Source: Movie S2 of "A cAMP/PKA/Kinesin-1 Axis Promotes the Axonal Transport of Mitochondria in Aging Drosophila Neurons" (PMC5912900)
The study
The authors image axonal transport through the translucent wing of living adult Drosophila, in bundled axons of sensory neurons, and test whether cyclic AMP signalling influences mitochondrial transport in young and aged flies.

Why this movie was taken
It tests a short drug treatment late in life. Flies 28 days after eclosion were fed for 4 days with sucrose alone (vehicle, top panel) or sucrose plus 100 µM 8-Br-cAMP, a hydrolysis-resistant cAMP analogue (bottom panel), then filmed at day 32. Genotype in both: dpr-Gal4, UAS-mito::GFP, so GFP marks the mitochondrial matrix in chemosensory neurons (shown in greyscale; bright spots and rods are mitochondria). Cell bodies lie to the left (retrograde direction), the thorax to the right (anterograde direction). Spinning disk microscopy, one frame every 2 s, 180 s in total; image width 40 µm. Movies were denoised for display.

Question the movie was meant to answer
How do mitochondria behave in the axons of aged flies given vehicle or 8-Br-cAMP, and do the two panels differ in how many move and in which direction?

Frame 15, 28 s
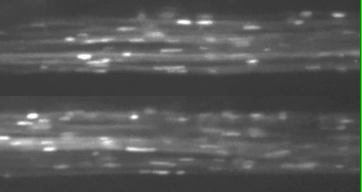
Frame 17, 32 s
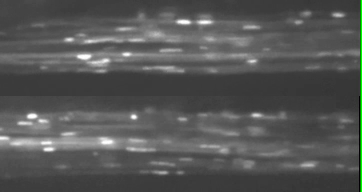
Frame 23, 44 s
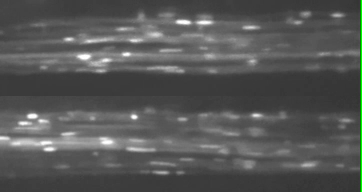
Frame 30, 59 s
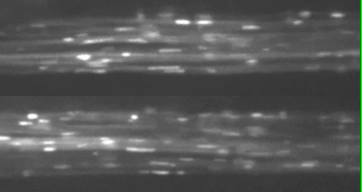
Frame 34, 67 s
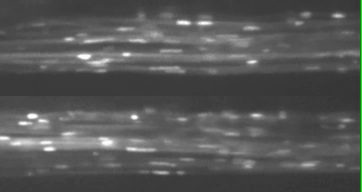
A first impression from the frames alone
A parked mitochondrion is pulled out about 1.4 µm toward the cell bodies, then returns almost to its starting place, fast at first and then slowly. Seen: the rod leaves its place after 28 s, reaches its limit near 34 s, recovers much of the distance by 40 s and keeps creeping back until about 77-95 s. Its length stays about the same and the rod beneath it does not follow. Bright vehicle neighbours share a slow drift of about 0.3-0.4 µm over the movie. After allowing for that drift by eye, the rod ends within about 0.2 µm of where it began and stays there to 180 s. Notes 5-6 and the summary call this a motor reversal. Inference: a fast phase, a slow phase and a return to the origin look more like elastic recoil of an organelle that stayed tethered while dynein pulled briefly. If so, parked aged mitochondria may be held by compliant anchors, and some failed departures would be tether-limited rather than motor-limited. A chance kinesin run that stopped near the origin remains possible.

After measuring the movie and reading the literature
Parked mitochondria jerk away, then return home
In movies of nerves in living old flies, three mitochondria that had been sitting still moved about one micrometre toward the cell body and came back to, or nearly to, the spot they had left; whether a stretchy leash or a second motor brought them back was not tested.

What could not be tested comes first. No file allows a perturbation of motors or anchors, no young flies are shown, and the three events below were chosen because they return. Mechanism, rate, direction bias and any effect of age are therefore open.

What is seen: a long thin mitochondrion at the lower edge of the vehicle nerve sits still for 28 s, moves about 1.3 µm toward the cell bodies in three frames, and comes back. Both ends move together and length holds at about 29-32 px. Five neighbours shift by about a pixel or less while the rod shifts by about twelve. A focus jump occurs just before departure; the reverse jump at 140 s moves nothing, so coincidence is likely but a mechanical trigger is not excluded.

The first reader's description holds, with one correction: the return is 80-88% complete and the rod stays 0.1-0.3 µm short. It slows on the way out and on the way back. A 7 s exponential fits the return better than constant-speed runs that stop, but ties with two runs against one neighbour.

Similar events occur in both panels of Movie S1 and in neither panel of S3 or S4: three events in 3 of 8 panels, 2 of 4 movies. In the S1 control a mitochondrion moves out 0.88 µm and is home within about 8 s of its peak. In the dunce-RNAi panel another moves out about 0.7 µm and is home within one frame. Neighbours are still.

Elasticity is not shown. It is preferred in one of the two events that can be fitted; the control event fits constant speed better. Return times differ, about 7 s, 3 s and under 2 s. The dunce mitochondrion had only just parked, later crept, and then left. Published recoil of artificially tethered endosomes takes about 20 ms, so a 3-7 s return would need far more drag, a softer or viscoelastic link, or motors acting during it (inference). I put a compliant tether at 45% and motor reversal, perhaps to a docking site, at 40%.

The source paper neither traces nor discusses the event (Figure 1E; text; supplement). The nearest paper, from the same laboratory, saw short oscillations only just after wing unfolding and excluded them from transport. What is left as new is small: three out-and-back excursions of parked mitochondria in aged nerve. The deciding test is faster imaging of all excursions, not only returning ones, asking whether return speed scales with displacement and whether end points cluster at home, with kinesin or anchoring perturbed.

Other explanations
1. Motor reversal: dynein run, then kinesin return that stops at or near the origin, perhaps a docking site. About 40%. For: outward speed about 0.3 µm/s is in the paper's retrograde range, return 0.13-0.15 µm/s is not far from its anterograde mean of 0.23; the luciferase event fits constant speed; the dunce mitochondrion later departs. Against: slow tail of the main return; two near-exact end points (but selected).
2. The microtubule or ER carrying the mitochondrion slid and returned, or an unlabelled organelle pulled it. About 10%. Not testable with mito::GFP alone; the lower rod's small shift at f17 is weakly compatible.
3. Tissue twitch or focus artefact. About 5%. For: focus jump just before departure. Against: five neighbours move about 1 px or less while the rod moves about 12 px; the reverse jump at 140 s gives no excursion; S1 neighbours are still.
4. Denoising or shape change: rejected, both ends move together over many frames. Raw, undenoised frames are not available.

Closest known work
Nearest in system: PMC4732301 (passages opened), same laboratory and wing nerve. It reports short-range oscillation of mitochondria just after wing unfolding, 'not observed at other stages', and excludes it from transport. New here: single retrograde departures with return, in three mitochondria of about 30-day flies.
Nearest in mechanics: PMC4674899 (passages opened). Retrograde axonal endosomes tethered by laser and nanoparticles stall, detach and recoil by about 0.2-1.4 µm. Same: axon, slowing, recoil, size. Differs: induced tether, endosomes, and k/γ about 47-65 per s (about 20 ms), over a hundred times faster than our 3-7 s; this speaks against the same simple spring.
PMC3069964 (abstract opening only): spring-like interaction of melanosomes perpendicular to the track. PMC4930613 (abstract only): syntaphilin/DISC1 anchoring of axonal mitochondria.

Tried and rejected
First crop with view_frames missed the rod. Whole-field twitch and focus artefact tested with neighbours and the second focus jump: unlikely. Biexponential return: no gain over single exponential. Automated excursion scan: the first run returned nothing. The second found both S1 events, but its printed list, cut at 12 per panel, did not show the main rod and is full of passing movers; it therefore fails its positive control as printed and gives no rate, no denominator of parked mitochondria and no direction bias. Candidates in S3/S4 (other3_0 y57 and y63; other4_0 y37 and y43) not counted. Aged versus young cannot be compared: all panels are aged flies. Withdrawn from my first version: that three returns to home exceed chance, and that the retrograde direction is meaningful.

